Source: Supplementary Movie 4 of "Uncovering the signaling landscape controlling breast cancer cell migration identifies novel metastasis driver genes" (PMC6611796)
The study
The authors knock down signalling genes one by one with siRNA in two human triple-negative breast cancer cell lines, Hs578T and MDA-MB-231, and test which genes affect how the cells migrate.

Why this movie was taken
It is the mock transfection control for the live single-cell migration assay in MDA-MB-231; companion movies show knockdowns and the other cell line. The cells stably express GFP, shown here in greyscale; it marks the cells and is not described as a reporter of any activity. About 65 h after mock transfection, cells were seeded in full medium on fibronectin-coated glass-bottom 96-well plates, with no directional attractant described. Widefield-type live microscopy, 20x objective, 2x2 stitched fields, one panel. One frame every 12 min for about 12 h (59 frames), played at 10 frames/s. No clock or scale bar is visible in the frames supplied.

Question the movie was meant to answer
How do individual control cells behave over these hours: do they move, how far and in what manner, and does their shape change?

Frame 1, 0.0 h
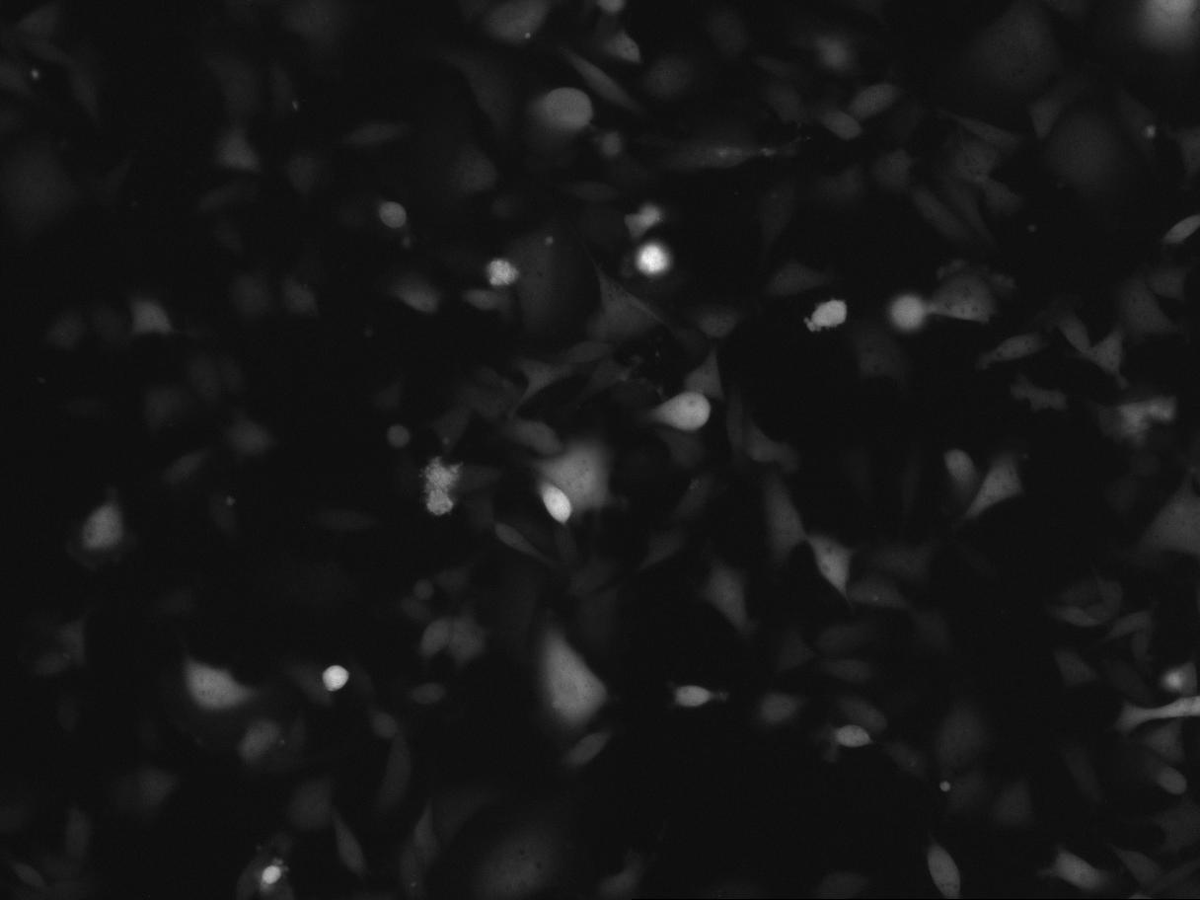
MDA-MB-231 cells are mesenchymal-like human breast cancer cells that, as known from other work, largely lack stable E-cadherin junctions and so crawl as individuals. They grip fibronectin mainly through integrins such as α5β1. Rac- and Arp2/3-driven actin assembly pushes the front forward, while Rho-driven myosin contraction pulls in the rear. With no attractant described, each cell must choose its own front, so I would expect wandering in many directions rather than a common drift. These mock-transfected cells set the baseline of speed, persistence and shape against which each knockdown is judged.

At the start the population has already attached and spread, but unevenly. Most cells are spindles or triangles with one or two tapering ends, pointing in no shared direction, and they lie scattered or loosely touching without forming a sheet. Some are broad and flat. A few are compact, smooth and bright, probably because rounding stacks more GFP-filled cytoplasm in the light path; they could be entering mitosis, weakly attached or dying. Several others have a knobbly surface, including one ragged pair of clumps near the centre of the field, which suggests blebbing or apoptosis. Brightness differences between spread cells probably also reflect variable GFP expression. A single frame cannot show which cells are moving.

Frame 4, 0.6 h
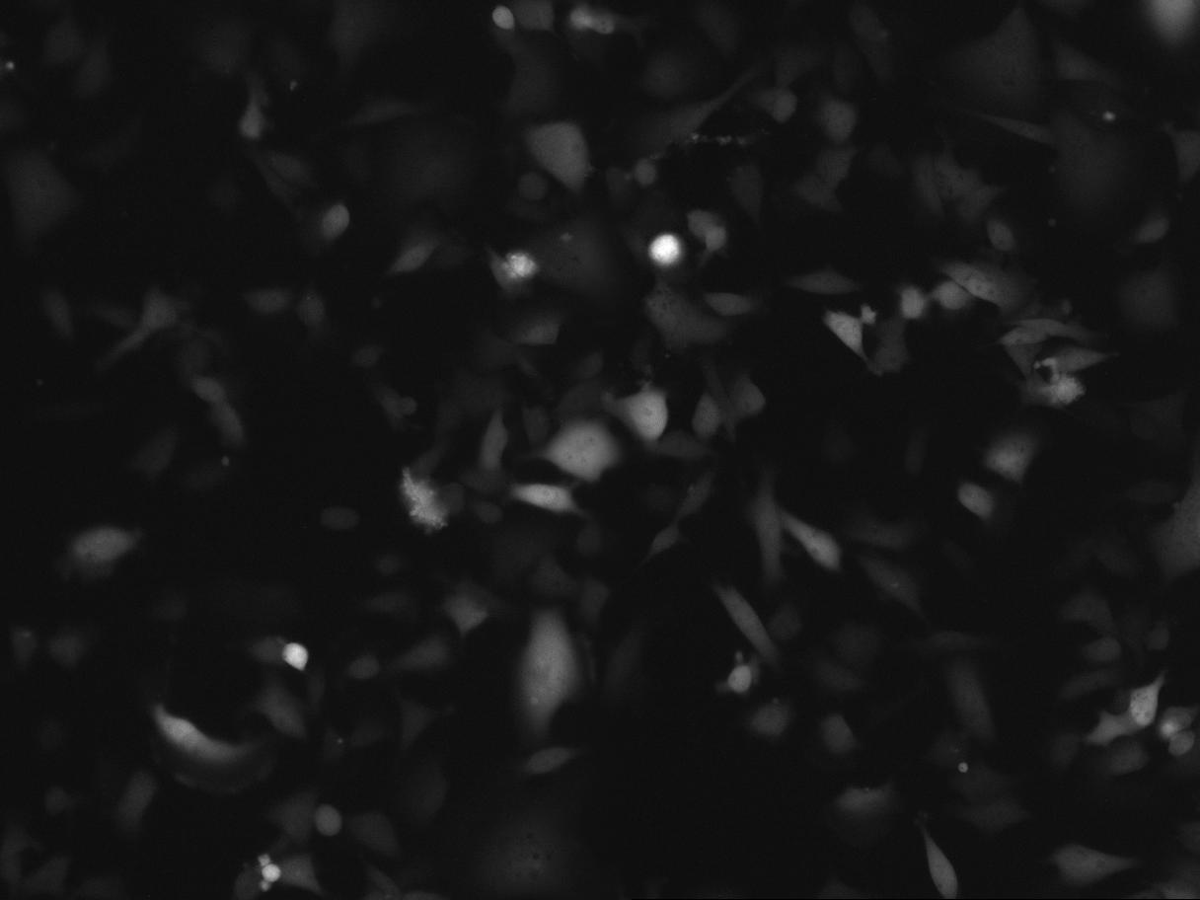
The cells are actively crawling and remodelling within tens of minutes, each on its own course. The compact bright cell beside the crescent-shaped one moves more than its own width one way, while a small tailed spindle shifts the opposite way and rounds up, so there is no sign of shared drift.

Shape changes are reversible. The bright cell against the broad central cell rounds by 0.2 h, then re-spreads into a spindle by 0.6 h, too fast for a typical division and with no second cell appearing. Its neighbour loses its long tail and shortens, probably through rear release and myosin contraction. The lower-left cell instead bends into a crescent with a faint, thin convex margin, probably an Arp2/3-driven lamella.

One knobbly cell spreads into a triangle, so my earlier suggestion of blebbing or apoptosis needs narrowing: it was probably viable and blebbing. The ragged central clump stays ragged, and the brightest sphere stays round, so their fates remain open.

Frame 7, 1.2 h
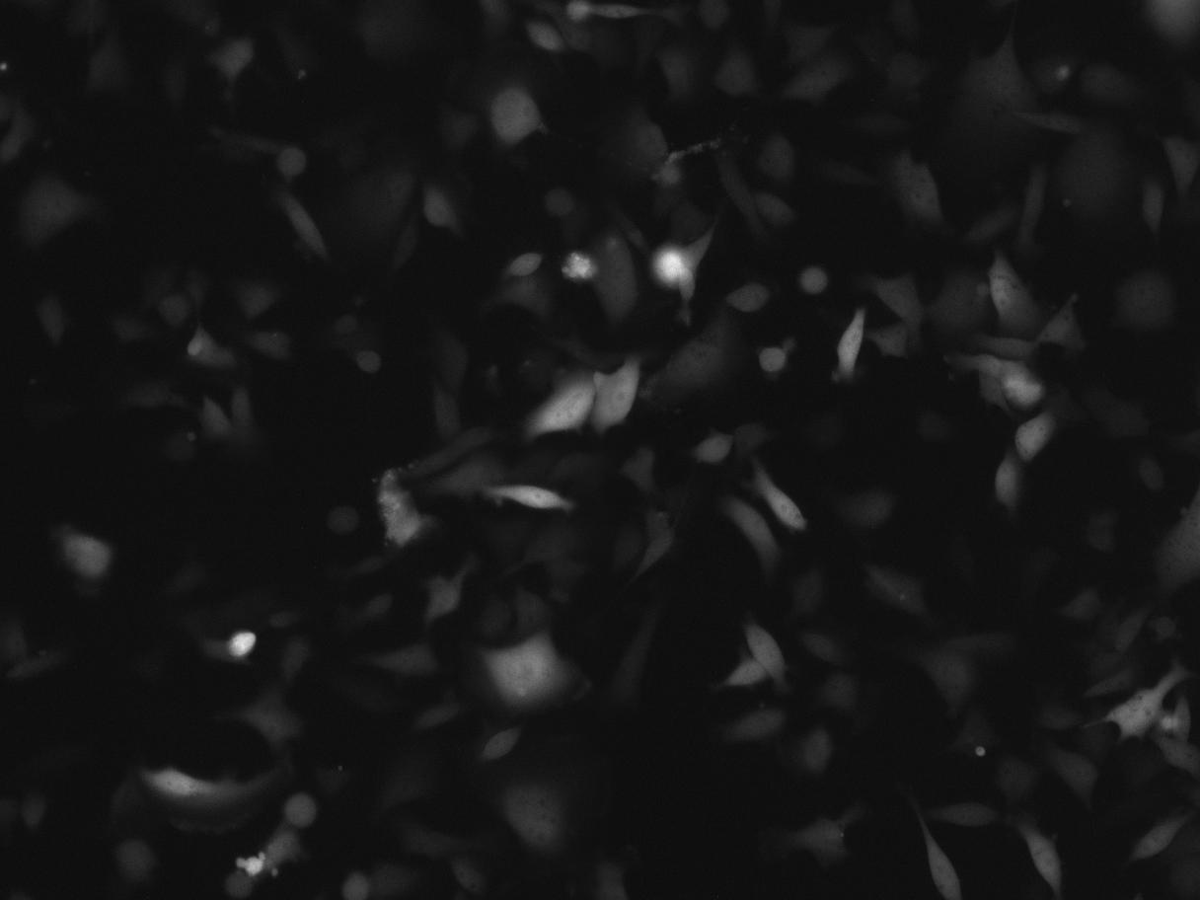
The cells keep breaking and rebuilding their polarity, and two more complete a reversible rounding cycle. A triangular cell right of centre is a compact sphere by 0.8 h, puts out pointed protrusions by 1.0 h and is a slim spindle by 1.2 h. Lower down, a blebbed cell smooths into a ball, then spreads beside a spindle-shaped neighbour. No daughter pair appears, so division is unlikely. A burst of cortical myosin contraction with loss of adhesion, followed by new integrin attachment, is a probable explanation.

The crescent cell advances toward its convex, thin margin, which supports reading that margin as a leading lamella. The broad central cell and its bright neighbour reshape and end pressed side by side, though contact alone does not show a stable junction.

The knobbly cell above them shifts steadily sideways without spreading, so it may be crawling or carried by a neighbour. The brightest sphere now appears to have tapering processes, but a spindle beside it may supply them, so its fate stays open.

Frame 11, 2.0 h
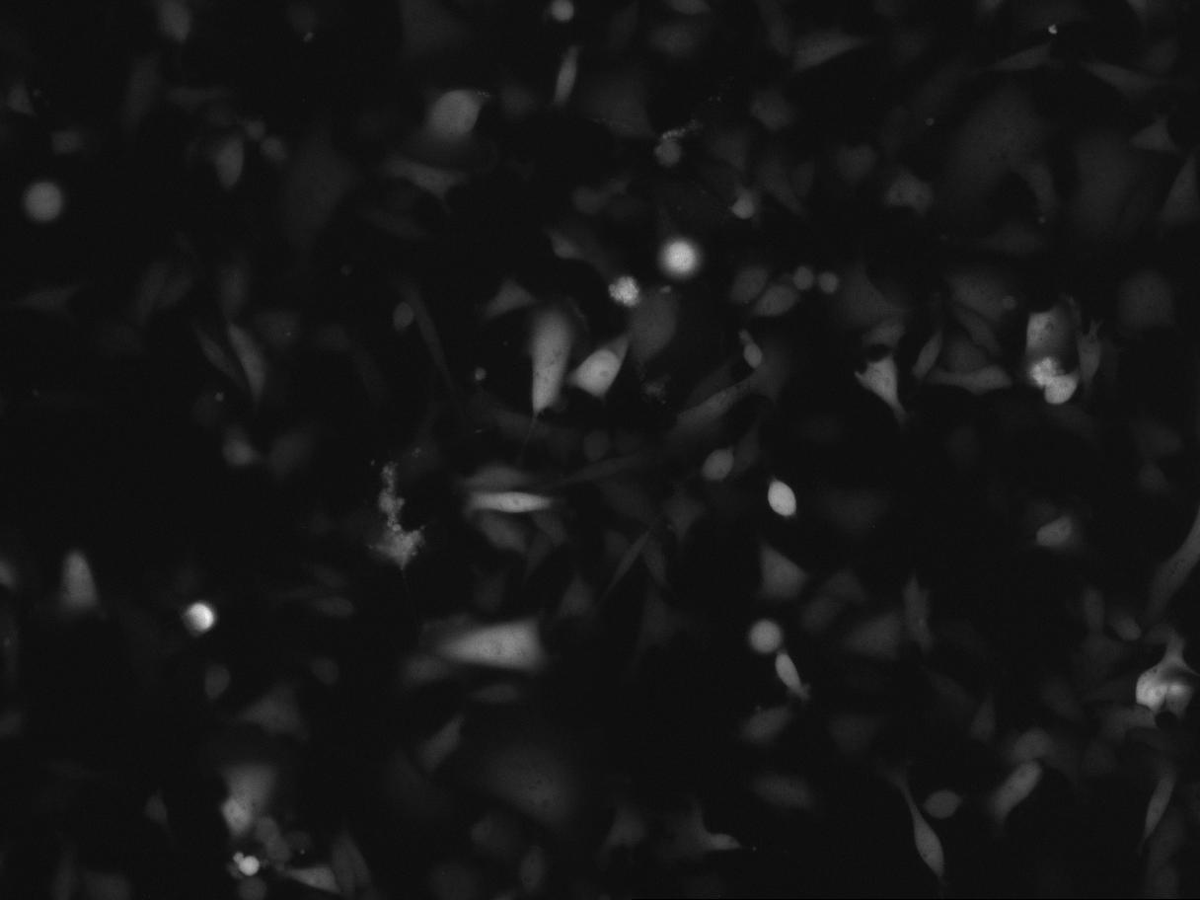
One cell appears to complete mitosis here, the first good candidate in this movie. A dim, smooth sphere to the right of the brightest one stays round and nearly stationary from 1.2 to 1.8 h, then is replaced at 2.0 h by two smaller, equal spheres side by side. That fits cytokinesis, although the chromosomes are unlabelled.

The faster rounding looks different. Two overlapping spindles below centre are both balls by 1.4 h, and one has re-spread by 2.0 h, so they are not daughters. The bright cell in the central pair separates from its partner, becomes a sphere by 1.8 h and is spreading again by 2.0 h, so that contact was transient. Its partner reverses polarity: its taper switches ends, leaving a thin, probably trailing tail as the body moves away. The crescent cell also loses its arc and turns.

The brightest sphere proves to lack processes; a departing spindle supplied them. Two hours of roundness makes ordinary mitosis less likely. The ragged clump thins into a fragmented strand, favouring a dying cell or debris.

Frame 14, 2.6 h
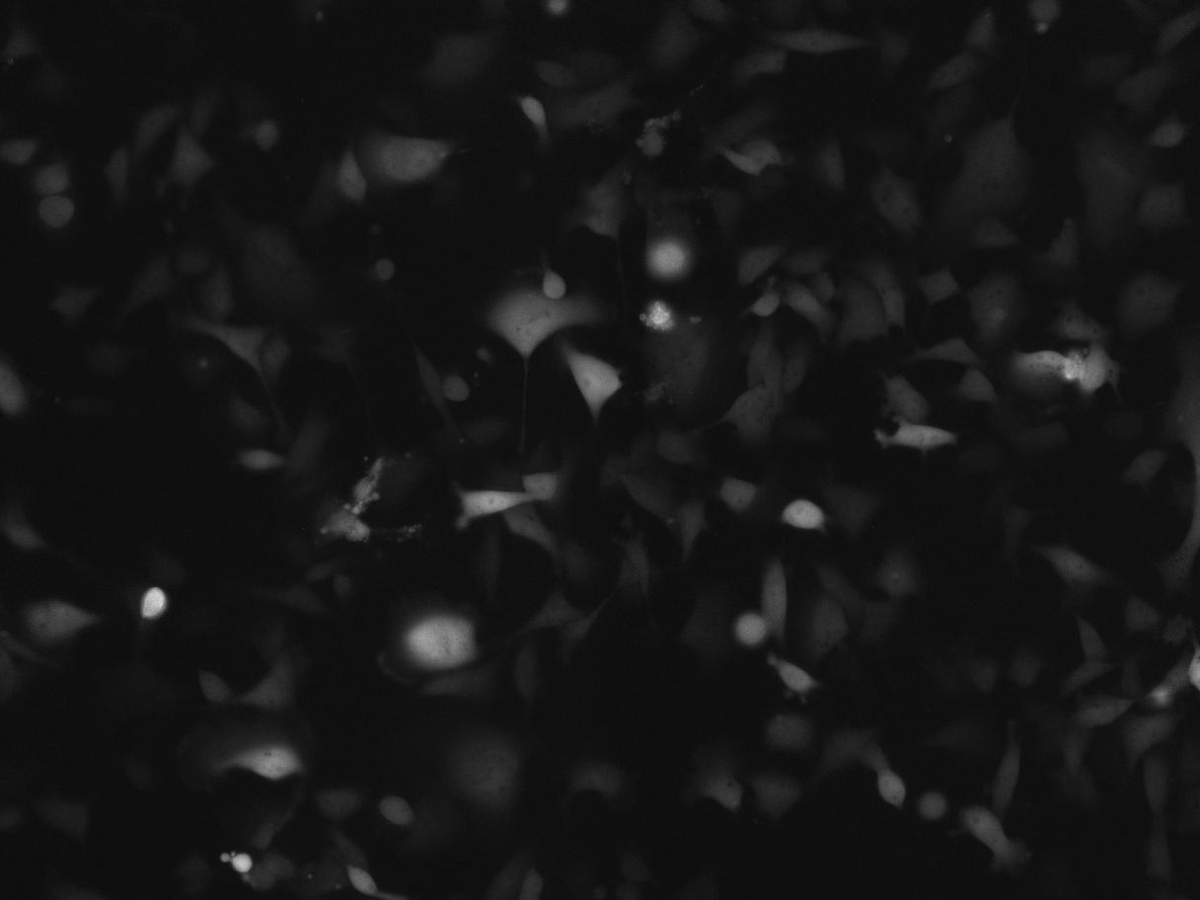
A second cell divides in this interval. A round cell at the far left elongates at 2.2 h, becomes two touching cells by 2.4 h, and remains a similar-sized pair at 2.6 h. That sequence fits anaphase and cytokinesis better than rapid contraction does.

Crawling cells now show clearer front–rear organisation. The tapered central cell fans out at its leading side while its tail stretches into a long thread, supporting the polarity reversal. Arp2/3 actin probably widens the front while adhesions at the tail resist release. The broad cell below the ragged clump pulls in its squared end, and its body thickens and shifts toward a thin lamella. A lower-left cell arcs behind a similarly broad, thin veil.

The bright compact cell nearby travels steadily with a fine tail, so rounding need not stop migration. Right of centre, another cell rounds at 2.2 h and re-spreads by 2.6 h.

The ragged clump shifts sideways, leaving a beaded arm; a dim cell may be dragging debris.

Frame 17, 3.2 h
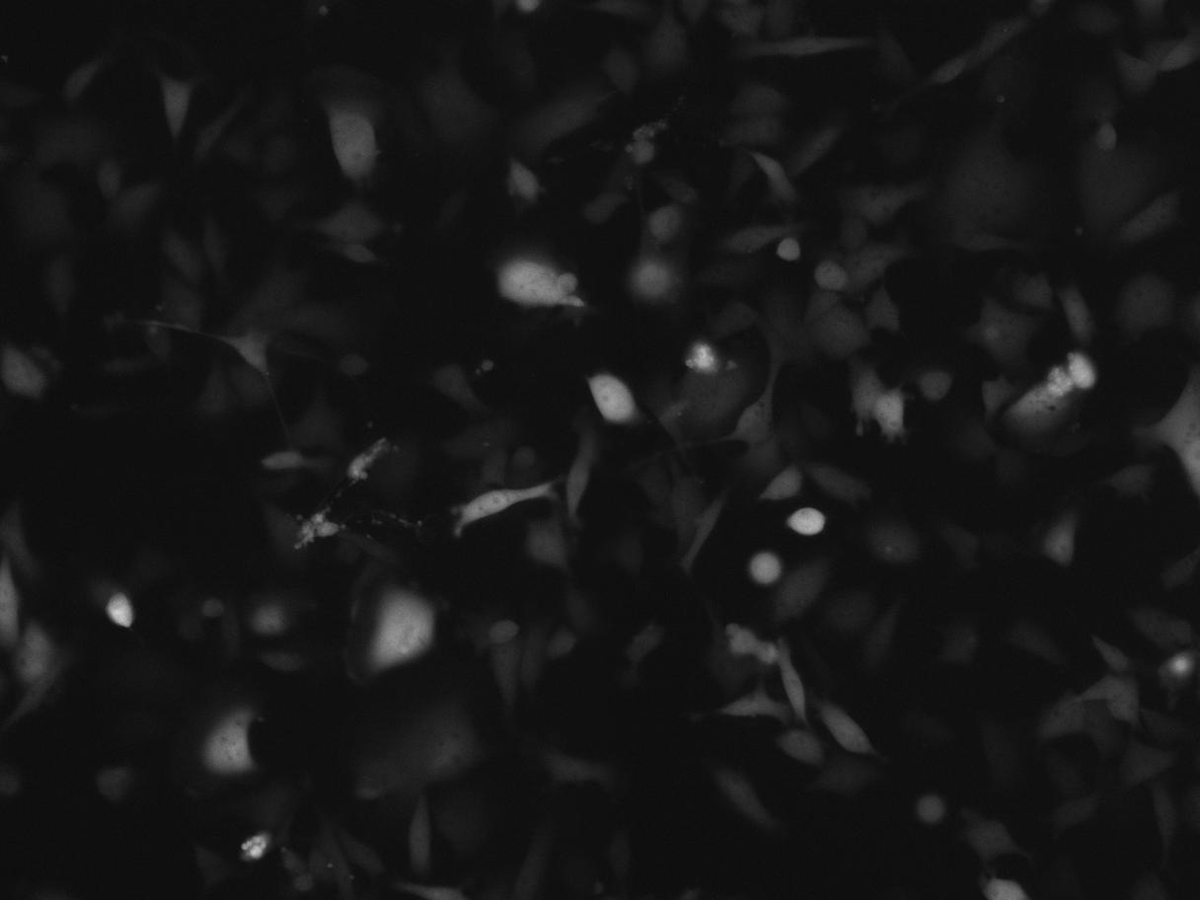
Retraction dominates this interval. The fan-shaped central cell keeps its thread-like tail to 2.8 h, but by 3.0 h only a short spike remains. The body then contracts, with a pointed rear on a new side, so it has turned. This supports adhesion-held tension ending in abrupt release, probably by myosin pulling or adhesion disassembly, though tearing is possible.

Below it, a spindle touches a neighbour tip to side, then separates by 3.2 h: another transient contact. Farther right, the spindle beside a ball rounds within 12 min without halving in size, while the ball, round since 1.4 h, becomes a knobbly, two-lobed mass at 3.2 h. Re-spreading with blebs and division into blebbing daughters both fit.

The brightest sphere, round since the start, blurs and loses about 40% of its peak signal without dividing, so it is probably either lifting out of focus or leaking GFP.

The knobbly cell shifts in step with a broad dim cell, favouring passive carriage. The ragged clump is pulled into two pieces, consistent with dragged debris. At lower left, a bright ball becomes lobed, a candidate for apoptosis or blebbing.

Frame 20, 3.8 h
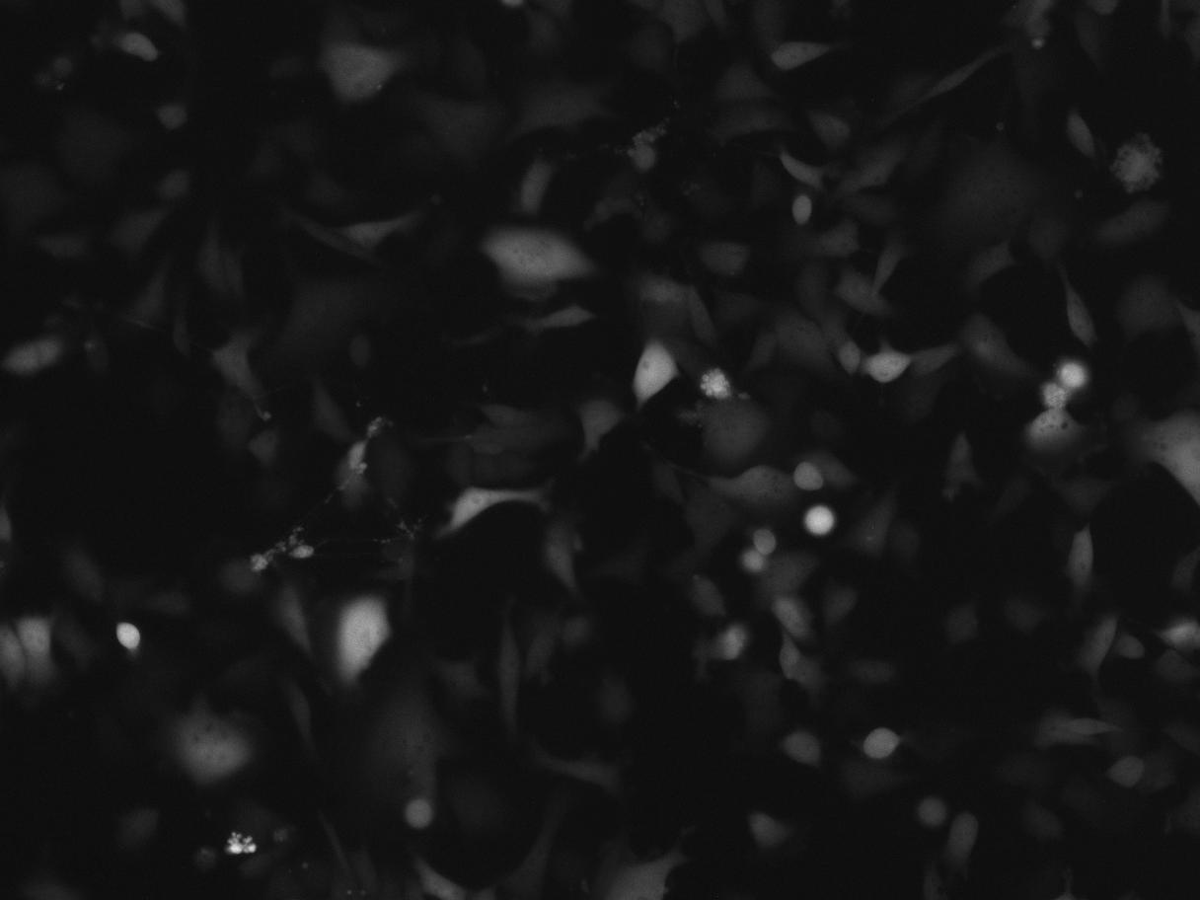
The population now shows division, probable death and persistent crawling side by side. Right of centre, a smooth ball becomes oval at 3.4 h and is two equal spheres by 3.6 h. They remain paired at 3.8 h, a third good candidate for cytokinesis.

The lobed cell at lower left breaks into a cluster of bright beads without re-spreading, which strengthens apoptosis over reversible blebbing. At upper right, a ragged, blebbed ball appears by 3.6 h where a broad dim cell lay, then expands and dims by 3.8 h. Caspase-driven ROCK activity could cause such blebbing, but recovery remains possible. The knobbly cell on the broad dim cell becomes grape-like and still shifts with it, favouring a carried corpse. The fading brightest sphere is gone by 3.6 h; a flat cell occupies its place, so re-spreading, lifting off and lysis all remain possible.

The bright central cell moves steadily about one body width, rounding briefly and then forming a tapered rear, so direction can persist through shape change. The tapered cell below it barely advances, probably held by adhesions at both ends.

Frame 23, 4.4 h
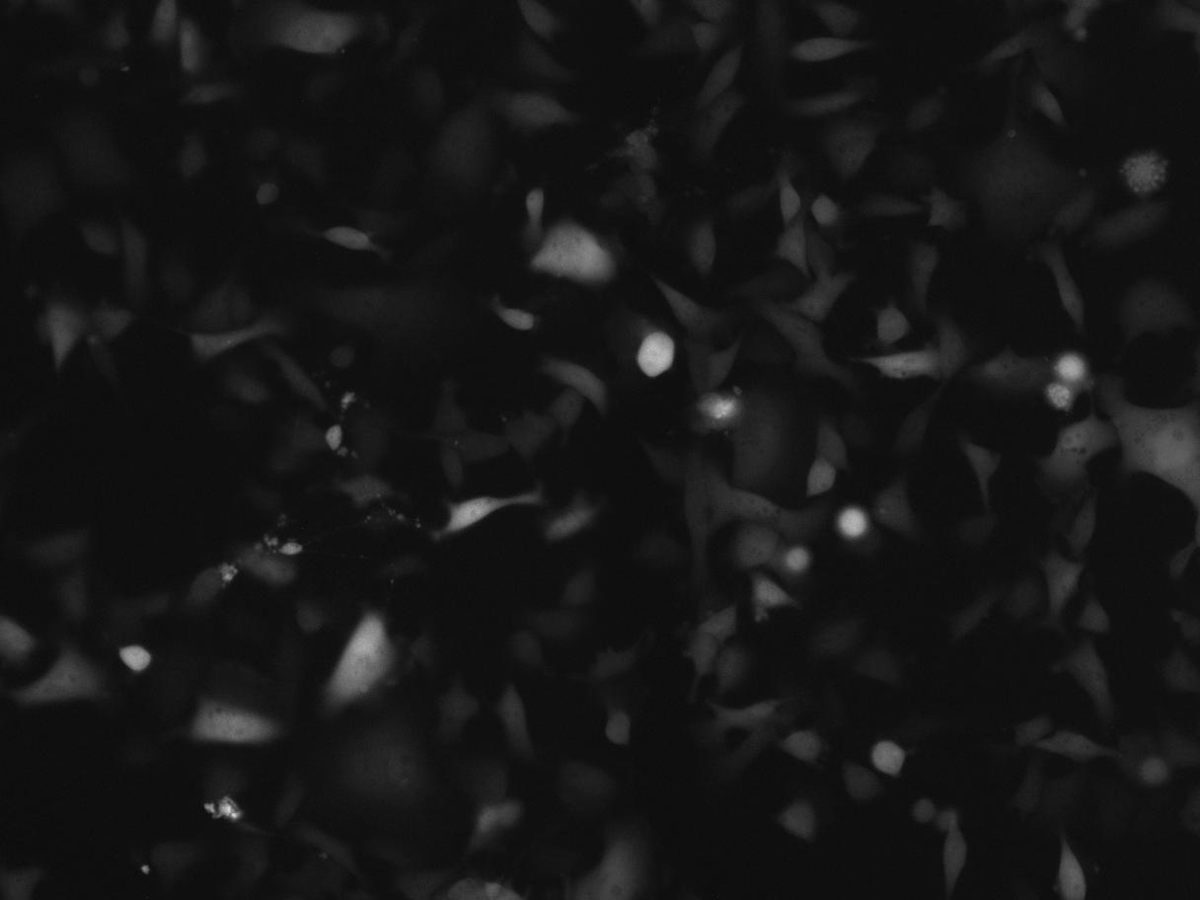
The bright central cell interrupts its migration: it elongates almost in place by 4.2 h, then collapses into a compact, slightly angular ball by 4.4 h. No daughters appear. Loss of adhesion at its tips plus cortical myosin contraction could explain this, but mitotic entry remains possible. The tapered cell below stays drawn out between two ends, consistent with opposing adhesions preventing net travel.

The broad cell above shows productive crawling. Its body advances while the rear stretches by 4.2 h, then retracts by 4.4 h.

The ragged upper-right ball and lower-left bead cluster fail to re-spread, strengthening the case for death. The knobbly cell now lags behind the broad dim cell and looks smoother and longer, weakening my carried-corpse interpretation. Right of centre, the spindle that became a bright ball at about 3.2 h has now stayed smooth and round for over an hour, shifting about one diameter, which makes it a candidate for mitotic entry. In the third candidate division, one partner stays round; a flatter cell beside it may be the other re-spreading.

